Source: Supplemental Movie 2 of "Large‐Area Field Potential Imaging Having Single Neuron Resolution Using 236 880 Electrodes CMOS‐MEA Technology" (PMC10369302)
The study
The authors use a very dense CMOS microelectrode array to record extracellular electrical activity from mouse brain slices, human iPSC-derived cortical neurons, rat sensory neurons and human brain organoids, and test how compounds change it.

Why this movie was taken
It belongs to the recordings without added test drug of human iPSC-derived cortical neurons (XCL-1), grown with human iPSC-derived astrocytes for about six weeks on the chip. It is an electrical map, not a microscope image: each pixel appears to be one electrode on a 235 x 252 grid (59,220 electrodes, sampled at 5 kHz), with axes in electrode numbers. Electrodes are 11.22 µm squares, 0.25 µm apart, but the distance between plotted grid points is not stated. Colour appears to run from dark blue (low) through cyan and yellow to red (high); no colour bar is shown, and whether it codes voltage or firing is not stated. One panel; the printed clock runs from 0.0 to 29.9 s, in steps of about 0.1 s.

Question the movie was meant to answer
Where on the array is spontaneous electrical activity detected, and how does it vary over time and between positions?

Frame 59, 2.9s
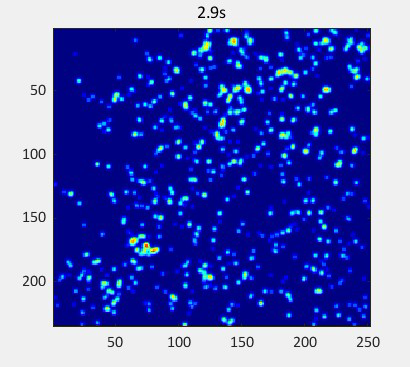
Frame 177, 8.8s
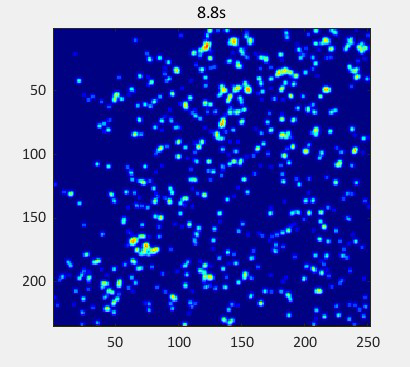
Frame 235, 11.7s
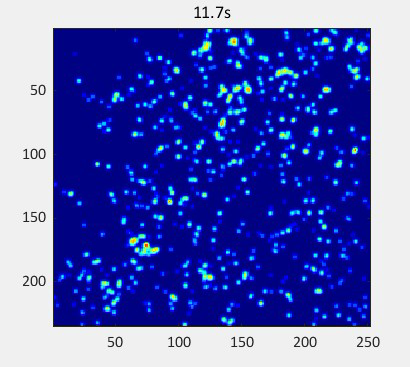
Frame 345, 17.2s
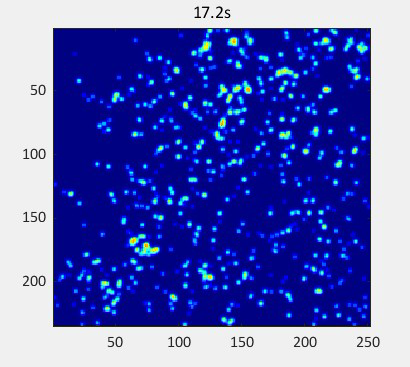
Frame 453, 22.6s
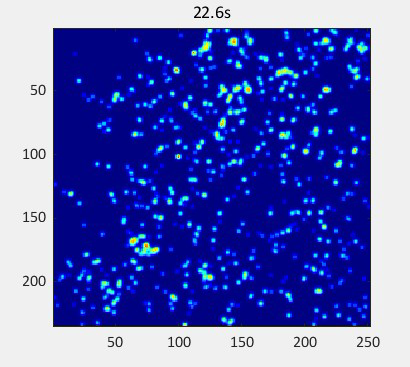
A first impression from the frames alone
One isolated site fires before all eleven steep network rises. Seen: the site rises before every event, usually by 0.4-0.7 s, for example at 2.95-3.05, 5.95-6.05, 14.35 and about 28.05 s; the sheets show it raised at 6.0, 9.3, 11.9, 20.5 and 28.1 s. It lies outside the strong clusters. Inference: this lead is far longer than direct conduction or one synaptic relay, so it may be a very excitable early responder reporting recovery, a pacemaker, or a trigger acting through slow build-up. Timing alone cannot separate these.

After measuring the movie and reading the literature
One early-firing site precedes all eleven network bursts
In one dish of human neurons that burst together about every three seconds, one spot fired ahead of all 11 bursts seen, usually by about half a second, but other spots were often active earlier still and whether it helps start the bursts is untested.

What cannot be tested comes first. Nobody stimulated or silenced this site, no receptor-block data follow it, and none of the four other movies shows this kind of culture. Cause is therefore open.

What is seen is solid. These human iPSC-derived cortical neurons burst together about every 2.9 s, eleven times in the movie. A small site at about column 124, row 196 gives a large, brief rise before the half-rise of all 11 bursts, by 0.22-1.27 s, typically 0.6 s. With its own surroundings removed from the average, the count stays 11 of 11 at 20, 30 and 50% of the rise, but falls to 10 of 11, with a median lead of 0.33 s, at 10%. A second pulse follows 0.30-0.65 s later in 10 of 11 cycles and falls close to the rise. That no pulse lacks a burst means little, since a burst always comes within about 3 s.

The site is not unique. Two of 258 active sites precede every burst, and nine more precede eight to ten. In windows of 1.5 and 1.75 s before half-rise, something else is active earlier in all eleven bursts; in a 1.3 s window this site is first once, in the last burst. The sites ahead of it change from burst to burst; the most frequent beats it in only 6-7 of 11. So it is one of the two most regular early sites, not the start of a fixed sequence.

Does it drive the burst? Nothing here shows that. At half-rise, its timing does not predict when the next burst comes (r=-0.09, n=10), but at 10% rise it does (r=0.67, p=0.03), so the test is indecisive. The population step at its pulse does not differ from that at recovery-matched times (p=0.51, n=10). Its timing co-varies with three of ten other early sites, which suggests shared drive, but not with the rest. I favour an excitable early responder, at about 60%; a contributing trigger (20%) and an entrained pacemaker (12%) remain.

The paper cites this movie only beside its count of neurons. Figures 4-6, S1 and Table S1 show bursts, rates, synchrony and drug effects, but no order of firing. Consistent burst leaders are well known in rat cultures, and a few have been shown by stimulation to start bursts. What is left is a human example in one culture over thirty seconds. Local stimulation or silencing, and a longer recording, would settle its role.

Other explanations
(a) Trigger or leader contributing to ignition, about 20%. For: 11 of 11, the most regular early site, no single site consistently before it (6-7 of 11 at best), and rare rat leader neurons can start bursts when stimulated (PMC11555060); at 10% rise its timing does relate to the interval (r=0.67). Against: lead varies 0.22-1.27 s, no detectable extra population step (p=0.51), and in the last cycle it fired early without an early burst (1 of 10 intervals). (b) Intrinsic pacemaker entrained by the network, about 12%. For: stereotyped pulse pair, and in-burst excursions are small (7-19 units against about 50-60 for large pulses). Against: its first-pulse intervals (2.2-3.15 s) vary more than the burst intervals. No receptor-block data for this site: the AP5 plus CNQX rasters do not identify it. (c) Axon or dendrite spot of an early cell elsewhere, about 5%; not testable without waveforms. (d) Display artefact, about 3%: no duplicate frames, all sites share the same display, 11/11 holds at three onset thresholds, but the size of the lead does not.

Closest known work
Nearest: PMC5567348 (opened passages), rat cortical cultures, 76 of 653 active channels (11.64%) are major burst leaders, stable over 15 h. Same: a small set of sites regularly leads bursts. Differs: rat, 60-electrode arrays, high-rate leaders, with stimulation. PMC3704672 (opened): burst leaders that also respond quickest to stimulation from any site, which fits an early responder. PMC11555060 (opened passages): 4 of 290 stimulated locations started network bursts; causal, rat. PMC3704913 (opened): local nucleation by noise focusing instead of special neurons. PMC13129645 (opened passages): hiPSC network model, bursts triggered by noise and recruitment shaped by incoming connections. PMC9578684 and PMC9338020 (keyword searches within the paper): nothing on leaders in the passages returned. PMC5808224 (keyword): only references returned. Left as new: one human iPSC example with its two-pulse timing, one culture, 30 s.

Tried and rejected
Uniqueness: rejected, 2 of 258 sites precede all 11. 'Never the earliest' (my first draft): narrowed, because the 25-frame window missed the first pulse of the last burst; it is first in 1 of 11 with 26 frames, 0 of 11 with 30 or 35. Extra population step after its pulse: not detected, p=0.51, n=10. Counts of other-site pulses just before and after its pulse: rise in all 11, but without a control for build-up, so not used. Same interval-prediction test on ten other early sites: two reach p=0.03-0.04 uncorrected (column 245 row 173, r=0.68; column 37 row 58, r=0.72), so the test can find a relation, but these would not survive correction. Shuffle nulls: do not survive correction over 258 sites. Duplicate frames: none.

